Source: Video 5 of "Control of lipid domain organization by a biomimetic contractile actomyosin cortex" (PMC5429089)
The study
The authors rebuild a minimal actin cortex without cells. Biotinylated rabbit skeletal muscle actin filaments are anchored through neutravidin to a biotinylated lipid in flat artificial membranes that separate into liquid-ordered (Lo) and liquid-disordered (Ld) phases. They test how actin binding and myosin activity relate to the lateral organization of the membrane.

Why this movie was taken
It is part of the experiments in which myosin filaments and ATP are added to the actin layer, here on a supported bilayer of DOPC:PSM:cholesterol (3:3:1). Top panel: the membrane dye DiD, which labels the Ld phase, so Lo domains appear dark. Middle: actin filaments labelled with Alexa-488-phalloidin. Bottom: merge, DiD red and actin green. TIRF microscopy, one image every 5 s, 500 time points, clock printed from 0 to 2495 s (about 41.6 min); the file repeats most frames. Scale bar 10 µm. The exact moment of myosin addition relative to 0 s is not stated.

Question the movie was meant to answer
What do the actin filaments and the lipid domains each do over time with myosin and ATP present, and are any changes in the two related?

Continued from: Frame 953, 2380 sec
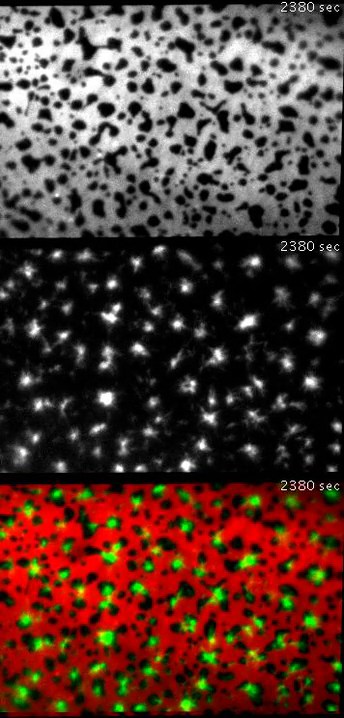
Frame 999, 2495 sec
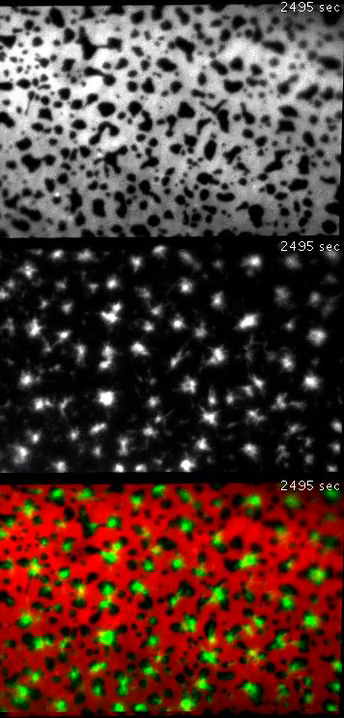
The system ends the movie nearly at rest: over these last 115 s the actin clusters keep their places, cores and short arms, and the Lo domains keep their bent, branched and dumbbell outlines, with no new fusion that stands out. About five-sixths of the bright foci sit within a Lo domain, while a minority lie over Ld.

Over the whole recording, the two layers responded on different timescales. Actin went from mesh to clusters mostly within about two minutes, then remodelled slowly. The Lo domains mostly held their places through that collapse, but from about five minutes onwards they fused and were reshaped around the clusters, so that there are now roughly 30% fewer separate domains. Lo expanded under the clusters, from about 60% to 78% of that area, while its coverage far from actin stayed near 28%. Preferential tethering to Lo probably explains this: contraction packs Lo-preferring tethers together, and Lo lipid gathers and bridges there, with support drag slowing the process and preventing rounding. Without a myosin-free membrane, ordinary coarsening may contribute. Whether myosin ended under balanced tension or in ATP-depleted rigor stays unresolved.

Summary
The system is a minimal cortex in which actin is tethered to a bilayer with Lo domains in an Ld phase. At 0 s actin was a faint connected mesh, already about twice as strong over Lo as over Ld. The mesh began to shift at about 65 s, after a focus disturbance near 50 s, and clustered by 105 s, probably because myosin was pulling. It had largely collapsed by 190 s. Links then broke and re-formed, clusters tightened until about 900 s, and actin was nearly arrested afterwards. One late exception was a link that parted at about 1920–1930 s, after which a cluster curled into a ring.

The lipids responded later and more slowly. Lo domains held their outlines through the fast collapse. Fusion was first clear by 345 s, was strongest to 900 s and slowed afterwards, though a new Lo bridge still formed after 2000 s. Most domains stayed put (typically shifting about 0.1 µm between 105 and 900 s), yet about 30% fewer separate domains remained at the end, many of them bent, branched or dumbbell-shaped. The blurs near 50 and 1980 s were optical.

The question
The movie largely answers it. Actin goes from mesh to star-shaped clusters, while Lo domains are locally reshaped and fused. The changes are related in space: Lo came to cover about 78% of the membrane under clusters, up from 60%, but stayed near 28% far from them. Areas of Lo were lost mainly away from clusters. This is hard to explain by ordinary coarsening alone. Mechanism and cause are less certain: myosin is unlabelled, its addition time is unknown, and there is no myosin-free comparison. Because joining outlasts actin movement, it cannot be only direct dragging of whole domains.

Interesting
1. Lo grows beneath clusters that have already stopped moving. Contraction may concentrate Lo-preferring tethers, which then gather Lo lipid by slow diffusion; in related membranes the tether lipid's phase preference set which phase followed actin (PMC3957580). I am confident of the growth, moderately of the cause. Repeating this with an Ld-preferring tether should reverse it.

2. Actin partly leaves Lo while contracting: the share of the brightest actin over Lo falls from nearly nine-tenths to about two-thirds by 105–145 s, then recovers to 84%. Pulling seems to outrun the lipids, which later catch up. I am fairly sure of the numbers; tracking single tethers would test the slip.

3. Joined Lo domains stay bent or branched instead of rounding. Clusters may hold or bridge them, or support drag may slow relaxation. I am sure of the shapes but unsure of the cause. Severing the actin late, or using a freer membrane, would separate these.

4. A cluster curls up when its link parts at about 1920–1930 s, so some links probably still carried tension half an hour after contraction began. Active myosin and elastic strain in rigor both fit. I have one clear case. Labelling myosin, cutting links by laser, or adding ATP or blebbistatin late would test this.

